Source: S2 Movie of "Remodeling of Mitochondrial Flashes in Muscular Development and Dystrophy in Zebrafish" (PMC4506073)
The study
The authors made transgenic zebrafish, Tg(β-actin:mt-cpYFP), that carry the fluorescent sensor cpYFP in the mitochondria of all tissues. They use live confocal imaging to study mitochondrial shape and activity in red and white skeletal muscle at several ages, and in a muscular dystrophy model.

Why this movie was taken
It is the 8 days post fertilization (dpf) example from red skeletal muscle, in a transgenic fish without dystrophin knockdown. The larva was anaesthetised with tricaine, embedded in low-melting agarose and imaged at room temperature with a 40X oil objective. Green is mt-cpYFP, which marks mitochondria and whose brightness is sensitive to superoxide and pH. The paper alternates 488 and 405 nm excitation; the movie shows one green channel, probably 488 nm, but this is not stated. Single panel, 100 frames; the methods give 1.57 s per frame, about 157 s in all. Scale bar 10 µm.

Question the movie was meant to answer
Does the sensor signal in individual mitochondria change over time at this age, and if so where, over what area and with what time course?

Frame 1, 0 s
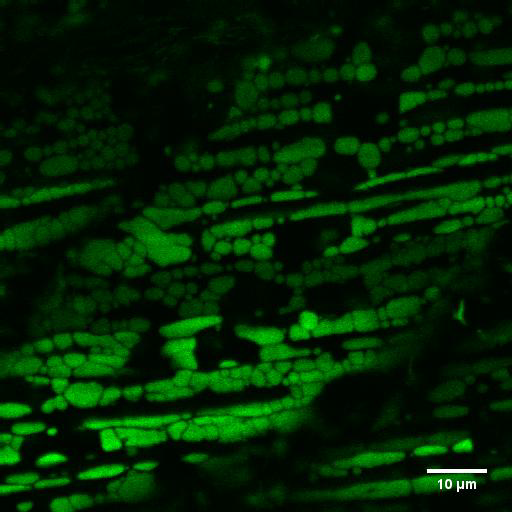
This is red (slow) muscle, whose fibres power sustained swimming mainly by oxidative phosphorylation. Their mitochondria supply ATP close to the myosin and calcium-pump ATPases. Here the mitochondria line up in rows along the fibre axis, and the unlabelled strips between the rows are probably myofibrils. Broader gaps bordered by clustered mitochondria, such as the one in the close-up, may hold nuclei.

The mitochondria range from beads 1 to 2 µm across to rods over 10 µm long. Many are pressed tightly together, yet thin dark seams still separate their matrices, so the population looks like abutting individual compartments rather than one continuous network. That matters for the experiment: mt-cpYFP sits in the matrix, and in other muscle its brief brightenings, called mitoflashes, depend on electron transport and have been attributed to bursts of superoxide, matrix alkalinization or both. Watching over time will test whether such events occur here, and whether they stay within one mitochondrion or spread to its neighbours.

At this moment the sensor fills most matrices fairly evenly, but two mitochondria stand out: a rounded one bulging from the chain just beyond the central gap, and a lens-shaped one near the left edge of the lower fibres. They could already be in an event, or may simply be thicker or better in focus, which one frame cannot tell. Whole groups are dimmer than others, probably because of depth or sensor expression, so resting brightness cannot be read as activity. With tricaine blocking excitation, the muscle should be at rest.

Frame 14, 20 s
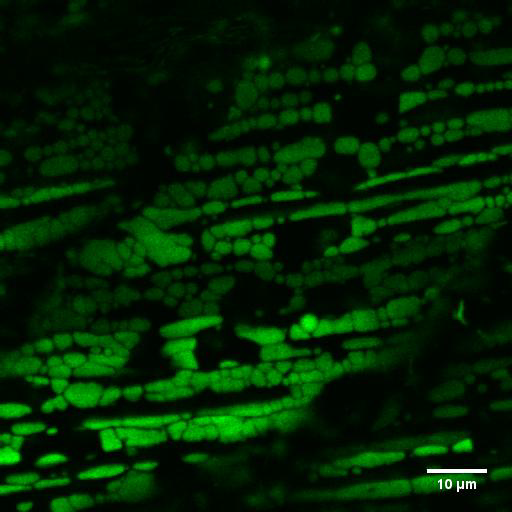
A few mitochondria undergo abrupt, confined matrix changes in these 20 s, while most hold a steady state, so the activity is sparse rather than tissue-wide. A mitochondrion at the left edge of the lower fibres brightens by about 30% within the first 5 s and is already fading at 20 s. A stretch of the tightly packed row below the gap, probably one mitochondrion, steps up by about 17% between 6 and 9 s and stays raised. Labelled mitochondria around each site change by no more than about 1%, which argues against a focal shift and fits separate matrices, each able to alkalinize or produce superoxide on its own.

The rounded mitochondrion in the chain beyond the central gap is only about 5% brighter than at the start. Two others fade steadily: the lens-shaped mitochondrion near the left edge, which also becomes slightly thinner, and a small bead close to it. Both were probably already recovering from events that began before the recording.

The rows keep their positions and the seams persist, with no visible fusion or division, so the fibres are not contracting, as expected under tricaine.

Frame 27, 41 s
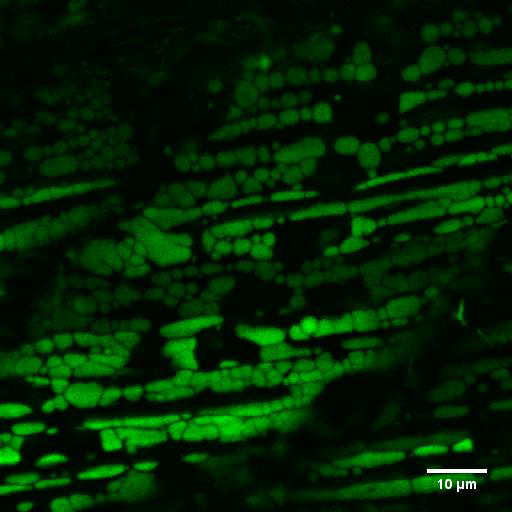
The elongated mitochondrion of about 8 µm beyond the central gap now shows a matrix event of the kind expected of a mitoflash. It brightens by about 20% along most of its length between 29 and 33 s, then fades much more slowly, so at 41 s more than half of the rise remains. The mitochondrion pressed against its underside barely changes, which argues against a focal shift and suggests that the event stays within one matrix. Fast rise and slower decay fit a burst of respiration-dependent alkalinization, superoxide or both, followed by recovery; this single channel cannot separate them.

A bead tucked under the tightly packed row brightens even more strongly, by about 40% between 28 and 31 s, and is also fading at 41 s. The two sites lie far apart, so their similar timing may be coincidence.

The nearby rounded mitochondrion changes shape more than signal. Its free margin withdraws by under 1 µm, mostly between 20 and 31 s, so it bulges less from its chain, while its peak brightness hardly changes. It may be rounding down or shifting slightly within the plane or through it.

Elsewhere the signal holds nearly steady and the rows stay in place. A seam beside the gap looks fainter, but slight defocus could explain that, so it is not evidence of fusion.

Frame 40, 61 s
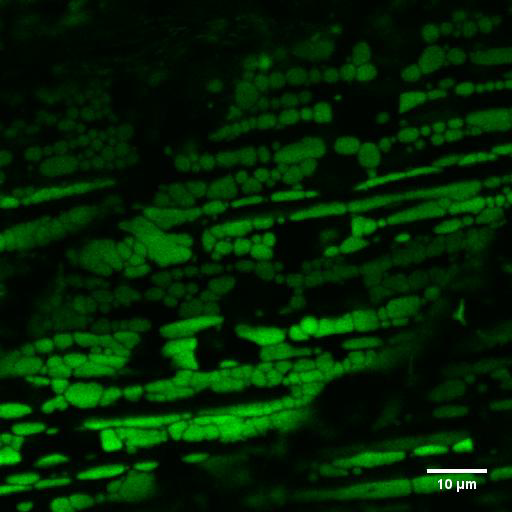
Several mitochondria in well-separated fibres step into new matrix events, while the elongated one that flashed beyond the gap falls back to near baseline without firing again. A matrix that recovers and then rests fits a self-limiting event rather than lasting damage or depolarization.

The strongest new event is in a small isolated mitochondrion in the fibres above, which brightens by almost half between 49 and 55 s. A mitochondrion in a different upper fibre and another near the left edge of the lower fibres rise by about 20 to 25% at nearly the same time, and one at the left edge of the upper fibres follows from about 55 s. The block-shaped mitochondrion, about 3 µm across, at the end of the tightly packed row brightens by about 15% between 53 and 57 s and has begun to fade by 61 s. Its rise stops at the seam with its abutting neighbour, so it probably reflects alkalinization or superoxide within one matrix.

The sites are far apart and the mitochondria around each stay steady, which suggests independent events rather than a spreading wave; the near-simultaneous onsets around 50 s are probably chance. The faint seam beside the gap is visible again, supporting defocus over fusion.

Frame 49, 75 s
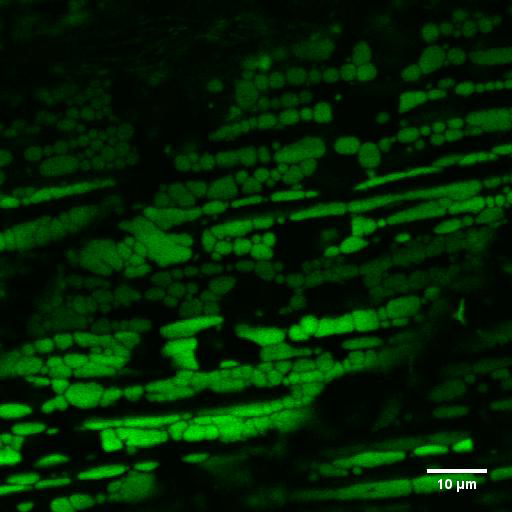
The mitochondrion abutting the block-shaped one at the end of the packed row, about 8 µm long, now undergoes a matrix rise of its own. Its mt-cpYFP signal climbs by about 23% between 66 and 71 s, so the step in brightness at their shared seam has largely gone. The seam itself persists, and the neighbour lagged by more than 10 s, which is more like separate compartments responding in turn than two continuous matrices. A third, larger mitochondrion further along the same row rises by about 20% at the same time, while the rounded one between them does not follow. A signal passed directly from neighbour to neighbour would have to skip it, so a shared local cue or coincidence is more likely.

A similar sequence appears in the chain beyond the gap: one mitochondrion rises from 63 to 71 s, and the next along it steps up at about 75 s. In cultured cells, pH flashes can pass between contiguous mitochondria without matrix mixing (PMC3981180), but a lag of about 10 s is no proof of that here.

The block-shaped mitochondrion has lost about half its rise, and its long neighbour is only starting to fade. Most other mitochondria stay steady, including the one that flashed beyond the gap.

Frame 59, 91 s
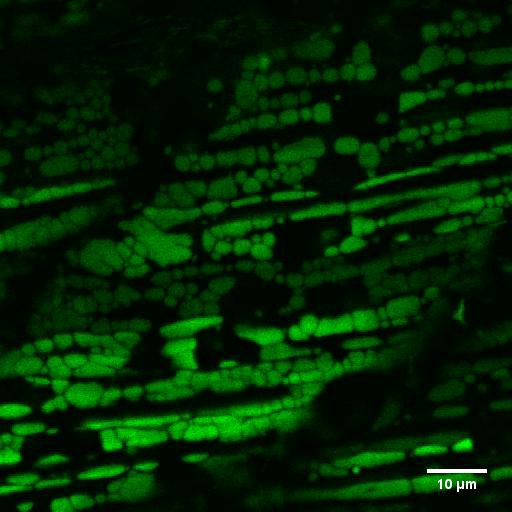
Small mitochondria in several fibres now show matrix events, while the earlier pair is recovering. An isolated bead of just over 1 µm, beside a chain in a more distant fibre, brightens by about half between 77 and 83 s and is still near its peak at 91 s. In the densely packed strand below and beyond the central gap, a bead about 2 µm across steps up by nearly 20% between 83 and 88 s and keeps most of that rise at 91 s. Its neighbours in the cluster do not follow, so the change is probably confined to one small matrix. A rounded mitochondrion in the upper fibres rises by about 30% from 85 s.

These rises take a few seconds, but none has recovered, so the matrices shift quickly and return slowly. That is longer than mitoflashes in mouse muscle, which last about 8 s at half height (PMC4589561); room temperature may contribute.

The long neighbour of the block-shaped mitochondrion has lost about half of its rise and the block itself is back near its earlier level, so both changes were reversible. The earlier flasher beyond the gap stays quiet. The scattered sites still favour local, mostly independent events over a tissue-wide wave.

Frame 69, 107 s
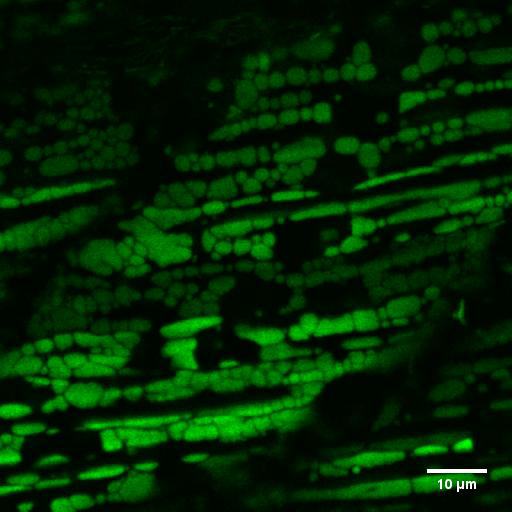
The muscle passes through a quieter stretch: most mitochondria hold a steady matrix signal, and a few shift modestly. The elongated mitochondrion of about 10 µm bordering the central gap, across from the earlier flasher, steps up by under 10% near 104 s. A mitochondrion in the fibres above rises by about 20% between 104 and 108 s, and another at the far end of a distant lower chain climbs more gradually until about 100 s. These are small changes, but each appears in a single mitochondrion while its surroundings barely move.

The 2 µm bead in the densely packed strand keeps well over half of its rise 20 s after its peak, so it has entered a sustained shift in pH or superoxide rather than a brief flash. The isolated bead in the more distant fibre is only slightly weaker than at its peak. Slow recovery of matrix pH or redox state would explain both.

At the end of the packed row, the block-shaped mitochondrion is again slightly brighter than its long neighbour, as it was at the start, and the seam between them persists. The earlier flasher beyond the gap has now stayed near baseline for well over half a minute, so recovery is not quickly followed by repeated firing. The rows neither shift nor visibly fuse or divide.

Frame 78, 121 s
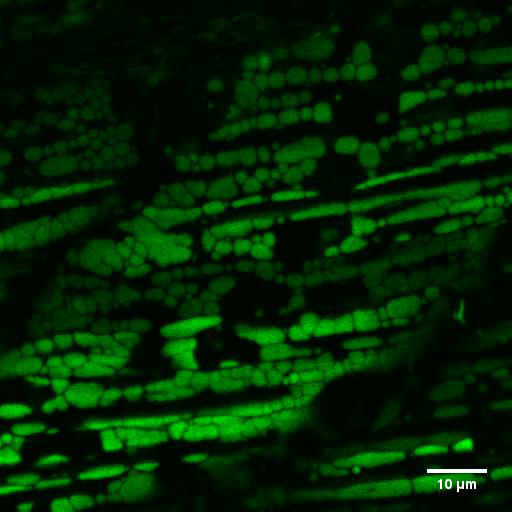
Several separate mitochondria step into new matrix events within a few seconds of each other. A rounded mitochondrion about 2 to 3 µm across in the packed row, beyond the far end of the block-shaped one's long neighbour, brightens by about 20% between 113 and 118 s and is still raised at 121 s. The mitochondria abutting it on either side do not follow, so this is probably alkalinization or superoxide within one small matrix. It is the same mitochondrion that stayed steady when both its neighbours rose about 45 s earlier.

The lens-shaped mitochondrion near the left edge of the lower fibres, which had dimmed and thinned since the start, recovers about 25% in signal from 115 s and thickens slightly. This is probably a renewed event in a matrix that had been relaxing. The mitochondrion pressed beneath the earlier flasher, which stayed steady during that flash, now rises by nearly 20% at 117 to 121 s, while the flasher itself does not refire. A bead at the left edge also begins to brighten at about 120 s.

Neighbours that respond at different times fit separately controlled matrices. The rows remain in register, with no visible contraction, fusion or division.

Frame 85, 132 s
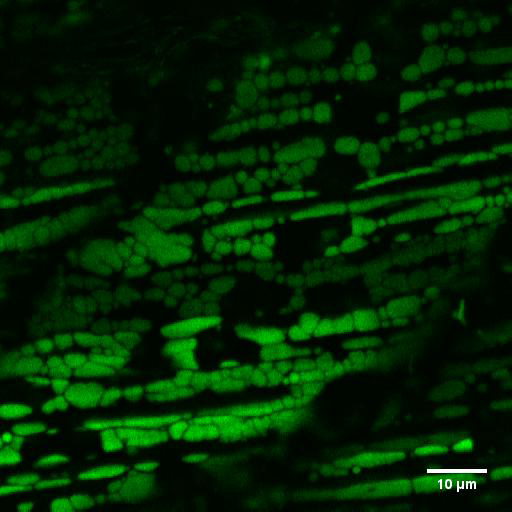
The main event is in a bead of about 1 to 2 µm in a cluster at the left edge of the lower fibres. Its mt-cpYFP signal rises by 40% or more between about 120 and 126 s, while the larger mitochondrion beside it keeps fading slowly. At 132 s the bead is still bright and only just starting to decline. A rise of this size in a few seconds, confined to one small matrix, fits a mitoflash by burst alkalinization, superoxide or both.

The 2 µm bead in the densely packed strand stays brighter than its neighbours, as it has since its step at 83 to 88 s. It changes by no more than a few per cent, so there is no clear second event, only a matrix still short of full recovery after more than 40 s.

The rounded mitochondrion in the packed row, the lens-shaped one near the left edge and the one beneath the earlier flasher have each kept much of their recent rise, which again shows slow recovery. The earlier flasher itself remains quiet. Some dim, distant clusters fade slightly together, probably from focus rather than a shared metabolic change.

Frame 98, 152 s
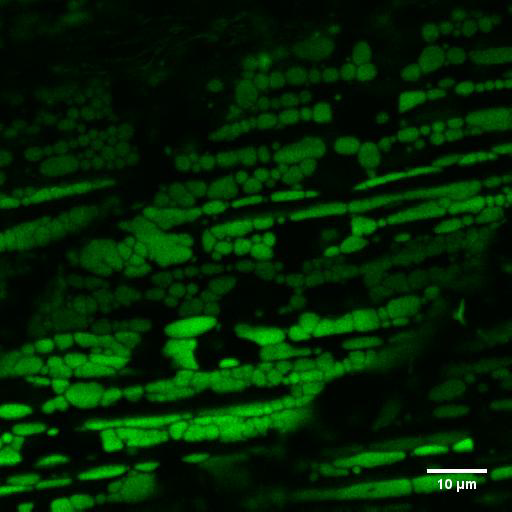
Matrix activity now comes with a change in mitochondrial shape. The 10 µm elongated mitochondrion bordering the central gap, opposite the earlier flasher, shortens by 15 to 20% to just over 8 µm and widens by about as much, mostly between 137 and 148 s. Its sensor signal rises by over 10% in the same seconds. It draws in both ends and its outline area hardly changes, so this is rounding up; one plane cannot show whether its volume changed. In mouse axons, redox events accompany shortening and rounding that later reverse (PMC4802380), and potassium and water entry into the matrix is one possible cause here. The mitochondrion beneath it changes little, so focus alone is an unlikely explanation.

The small, thin mitochondrion at the lower edge of the gap brightens by about two thirds around 141 s and looks thicker. A small bead near the left edge, about 10 µm from the block-shaped mitochondrion, brightens by some 75% at the same time and becomes shorter and rounder. That bead began the recording bright and rounded, then faded and lengthened, so in it the shape change appears reversible and repeatable, although it is small and sensitive to focus. The three onsets fall within a few seconds, which could reflect a shared cue or coincidence.

The left-edge bead that flared at 120 s has faded by about half but not recovered, and the 2 µm bead in the dense strand is still slightly raised.

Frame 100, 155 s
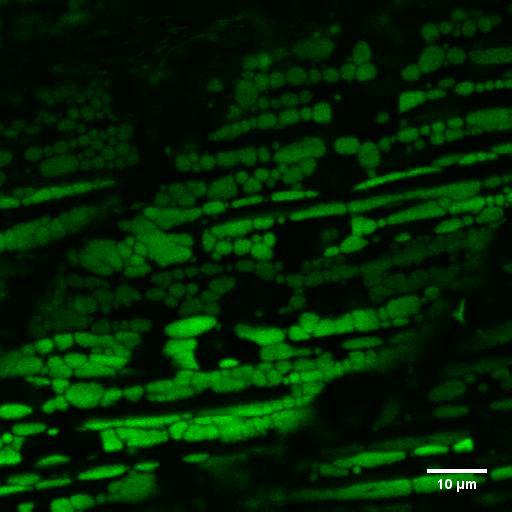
The muscle's mitochondria do not visibly change state over these last 3 s. The elongated mitochondrion bordering the central gap keeps its shorter, plumper form, and the thin one at the gap's lower edge stays bright and thick. The altered shape has therefore lasted about 9 s since it developed. That suggests a state held for a while, perhaps by altered ion and water balance in the matrix, but the recording ends too soon to show whether either mitochondrion recovers. Slight differences in brightness elsewhere are no larger than frame-to-frame flicker.

Over the whole recording, resting red muscle at this age shows some two dozen or more abrupt changes in matrix pH, superoxide or both, mostly confined to single mitochondria about 1 to 10 µm long. Typical rises of 15 to 75% take about 2 to 10 s, while decay to half commonly takes 20 to 60 s, and the latest ones have not ended. Far fewer abrupt falls occur, so this is a directed rise-and-recovery rather than random flicker. Most neighbours stayed steady, so the matrices probably respond largely independently, although a few nearby changes leave room for a shared local cue.

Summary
Red muscle mitochondria sit in rows between probable myofibrils, supplying oxidative ATP for sustained swimming. Tightly packed ones keep visible seams, as expected of separate matrices that can change pH or superoxide individually. For about 157 s the tranquillised fibres did not contract, most matrices held steady, and no fusion or division was visible. Some two dozen or more abrupt, confined rises broke this quiet. An elongated mitochondrion of about 8 µm rose by 20% at 29 to 33 s and was half recovered near 52 s. In the packed row a block-shaped mitochondrion rose at 53 to 57 s, then its long neighbour and a third mitochondrion at 66 to 71 s; the rounded one between those two followed only at 113 to 118 s. An isolated bead rose by half at 77 to 83 s, a 2 µm bead at 83 to 88 s, and a left-edge bead at 120 to 126 s; all recovered slowly. From 137 to 148 s a different elongated mitochondrion, about 10 µm long and across the gap from the first, shortened and plumped as its signal rose, while a thin one nearby and a bead farther away brightened around 141 s.

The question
The movie answers it for this fish. The mt-cpYFP signal does change in individual mitochondria, at scattered sites rather than as a wave. The 75 s frame shows the packed-row events, 132 s the left-edge bead, and 155 s the reshaped mitochondrion. Most changes covered single mitochondria 1 to 10 µm long and rose by 15 to 75% within about 2 to 10 s. Decay to half commonly took 20 to 60 s, slower than the roughly 8 s half-width in mouse muscle (PMC4589561), and several had not ended. Labelled surroundings mostly changed by no more than 3%, and upward steps far outnumbered downward ones, so focus or flicker cannot explain most of them. One channel cannot separate pH from superoxide, and one movie cannot give a rate for this age.

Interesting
1. *Shape change.* The mitochondrion by the gap shortened from about 10 to just over 8 µm and became plumper within about 10 s, with little change in outline area. This could be rounding without swelling, or rounding with potassium and water entry or permeability transition. I am confident of the shape change but not of its cause. Redox events in mouse axons show similar, reversible rounding (PMC4802380). Fast z-stacks with a membrane-potential dye, with and without cyclosporin A, would test volume and mechanism.

2. *Repeat events.* Two mitochondria near the left edge, a lens-shaped one and a small bead, were bright and thick at the start, faded and thinned over more than 60 s, then brightened and thickened again at 115 and 141 s. Some mitochondria may be more excitable, or more sensitive to the laser. My confidence is moderate, since their first rises came before the recording and thin mitochondria are focus-sensitive. Longer recordings at several laser powers, compared with random firing, would test this.

3. *Neighbours in turn.* Members of the packed row rose more than 10 s apart, one was skipped and rose about 45 s later, and two mitochondria by the gap changed around 140 s. A local calcium or redox cue could link them, and pH flashes can cross between contiguous mitochondria in cultured cells (PMC3981180), but coincidence is as likely. Testing needs spatial statistics over many events, simultaneous calcium imaging, and photostimulation of one mitochondrion while watching its neighbour.

